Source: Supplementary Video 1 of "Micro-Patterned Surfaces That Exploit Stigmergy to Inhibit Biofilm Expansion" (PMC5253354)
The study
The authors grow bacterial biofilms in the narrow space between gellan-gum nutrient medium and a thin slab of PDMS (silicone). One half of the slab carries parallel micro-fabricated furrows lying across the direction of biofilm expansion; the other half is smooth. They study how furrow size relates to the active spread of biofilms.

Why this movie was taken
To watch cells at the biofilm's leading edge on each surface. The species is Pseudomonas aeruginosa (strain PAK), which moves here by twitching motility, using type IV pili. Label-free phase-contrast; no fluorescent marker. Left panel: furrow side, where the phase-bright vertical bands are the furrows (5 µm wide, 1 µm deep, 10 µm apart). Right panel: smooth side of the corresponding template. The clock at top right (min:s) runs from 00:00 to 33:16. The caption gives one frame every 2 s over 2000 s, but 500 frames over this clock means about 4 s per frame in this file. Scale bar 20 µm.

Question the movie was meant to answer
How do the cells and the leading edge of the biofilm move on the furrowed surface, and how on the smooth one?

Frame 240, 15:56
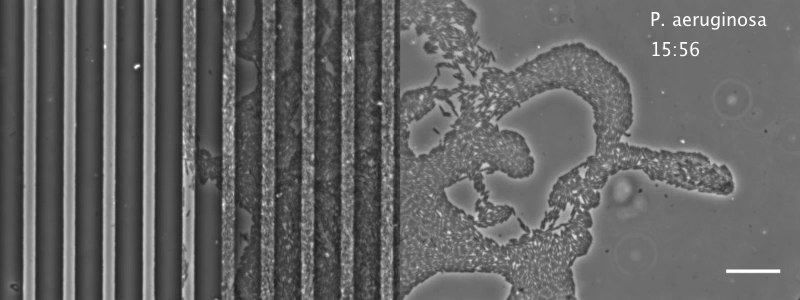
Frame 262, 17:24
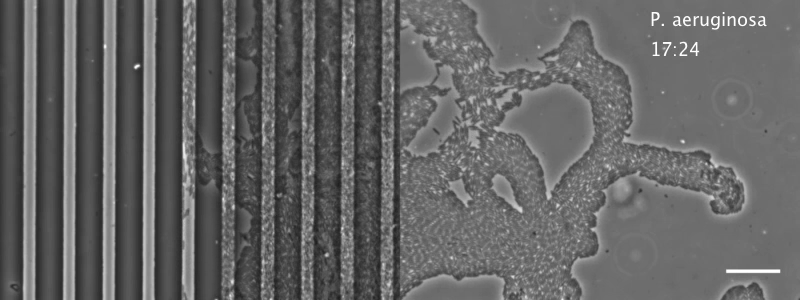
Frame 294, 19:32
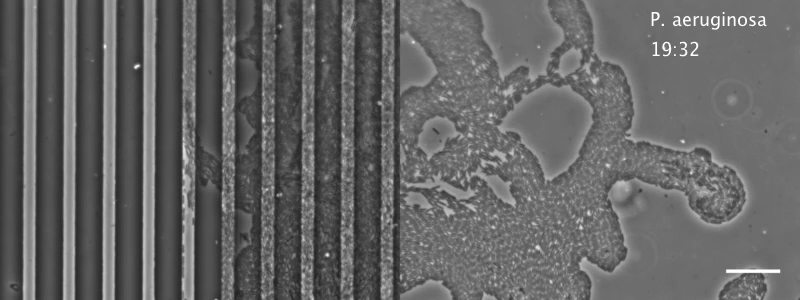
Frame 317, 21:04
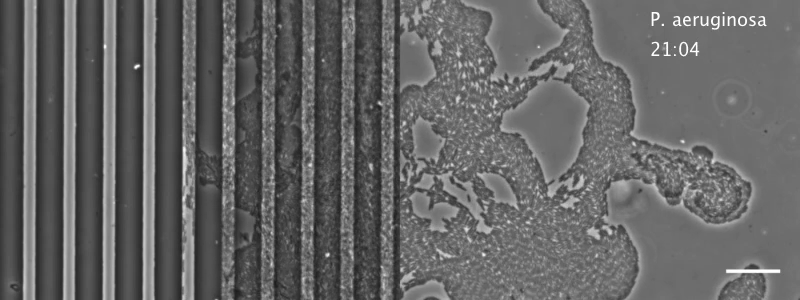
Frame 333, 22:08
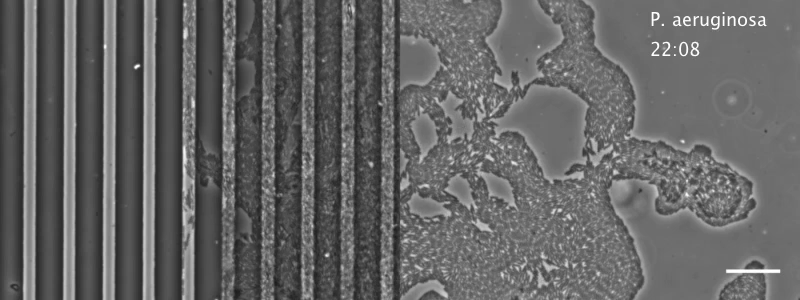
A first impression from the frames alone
Enclosed bare pockets stay pinned in place while a packed, moving sheet surrounds them. Seen: the small pocket enclosed at about 17:08-17:24 is still in nearly the same place, with a similar slant, at 33:16, although tears around it opened and healed and cells streamed past. The large enclosed space also stays open for over 15 minutes; one pointed corner barely moves while a rounded tongue enters from another side. Free tips meanwhile crossed comparable distances within a minute or two. So cell supply and speed cannot be the limit. Inference: cells must peel the gel from the silicone to enter new ground, and an edge bordering a small enclosed patch may lack the aligned, head-on group needed to do it; a local surface defect or repellent extracellular material is also possible. Lack of fresh ground is not enough, because another gap persists near ground that cells had covered earlier.

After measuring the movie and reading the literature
Untrodden islands refill more slowly than tears
In one movie of a thin sheet of crawling bacteria, two islands of ground that no cell had been seen to enter stayed partly bare for about 16 minutes while cells streamed past, and within enclosed gaps such ground was filled less often than ground the cells had already walked on.

What is missing comes first. Nothing here measures the gel, the matrix or raft alignment, there is no second P. aeruginosa movie, and only three gaps stayed enclosed through most of the last 200 frames. Two of the three have cores no cell was seen to enter; the third tore open in ground fully covered at the start.

P. aeruginosa spreads between gel and silicone as streams that bud, merge and tear. The first reader saw two bare islands that hardly move while cells crowd past, and that holds. The almond pocket is present in all 239 frames from 262 to 500, about 16 minutes, its centre wandering less than half a micrometre (SD) beside cells moving roughly 6-8 µm/min. Drift is small and no particle is visible. Only a core is fixed: the almond's area ranges from 35 to 124 µm² with the looseness of the sheet, and the larger space shrinks from 725 to 428 µm².

Ground history matters inside enclosed gaps. At matched distance and sheet fraction, never-entered ground was covered within a minute 7% of the time and used ground, bare at least a minute, 34%. Taking gaps as units, used ground refilled more in 8 of 8 tracks, about six separate sites, and dropping any one changes little. Supply of cells is therefore not the limit. At this geometry enclosed and open new ground do not differ detectably; where little sheet surrounds the edge they do, 5% against 22%, probably because free raft tips are there.

Several measurements narrow this. At protruding open edges new ground is entered more readily than used ground, 31% against 16%. Gap lifetimes agree only for gaps above 150 µm² and are equal or reversed in smaller classes; some gaps on mainly or wholly used ground last 3-7 minutes. Never-entered pixels are also selected for being hard to enter.

My reading, inferred, is that new ground is opened by outward raft fronts, which pocket edges seldom form, while used ground keeps some mark that eases return. I put this at about 60%. It keeps the first reader's lack of a head-on group, finds no clear need for enclosure, and restores ground history, which that reader set aside, as a partial factor.

The source paper says rafts are needed for new territory and that cells follow furrows they forge; its figures show islands but measure none. The nearest paper opened, the stigmergy review, states the trail-following principle. What remains is a gap-by-gap measurement in one movie. The other movies show a swarming species and do not test it.

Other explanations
1. ENCLOSURE ITSELF (trapped liquid, no head-on group), about 20%. For: at sheet fraction <0.4, enclosed never-entered edges are invaded less than open ones, 0.046 vs 0.215 (difference 0.11-0.21). Against: no detectable difference at 0.4-0.8; the low-fraction open set holds the free raft tips; the large space is entered late by a tongue.
2. SELECTION OR LOCAL PROPERTIES (defect, invisible chemistry), about 15%. For: fixed place, selection bias as above. Against: no visible particle; the pocket outline was made by the merging bud; the torn long-lived gap sits where cells had moved freely.
3. CELL SUPPLY OR SPEED, about 3%. Against: cells pass at about 6-8 µm/min and used ground in the same gaps refills in 8 of 8 tracks.
4. IMAGING OR SEGMENTATION, about 2%. Against: little drift, unique frames, outlines checked by eye. Small-gap areas are threshold dependent: the first mask lost the almond at frame 458, the second did not.

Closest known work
NEAREST: PMC4306409 (Bacterial Stigmergy review; passages opened): vanguard rafts forge a furrow that followers prefer and refine, giving the lattice network of P. aeruginosa. Same principle. Left as new: gap-by-gap refill rates of used versus never-entered ground, and the lack of a detectable enclosure effect at matched geometry, in one movie.
PMC5253354 (source; opened in full): same movie, rafts and furrow-following; no gap measurement.
PMC4881031 (Myxococcus xanthus; passages opened): cells turn onto trails rather than virgin territory, furrows deeper with traffic, merged rafts form a relatively stable reticulum; the passages read give no gap refill rates.
Gloag 2013 and Semmler 1999, cited by these, were not opened (one guessed id failed) and may describe persistent islands. PMC6491038 (swarm thin-film theory) was seen in search only.

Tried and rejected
Drift, repeated frames and segmentation failure as the cause of the fixed place. A visible particle. Using 8 bare cores as 8 persistent pockets: dropped, since only 3 were enclosed for most of the last 200 frames. Gap lifetimes: 824 fragmented tracks; >4 min in 4 of 52 with a virgin core and 0 of 745 without, but size classes disagree and the long torn gap was broken up, so not relied on. Enclosure as controlling factor: not detected at sheet fraction 0.4-0.8, but seen at <0.4. New ground harder everywhere: rejected, reversed at protruding open edges. Automatic area on the furrow side: failed.

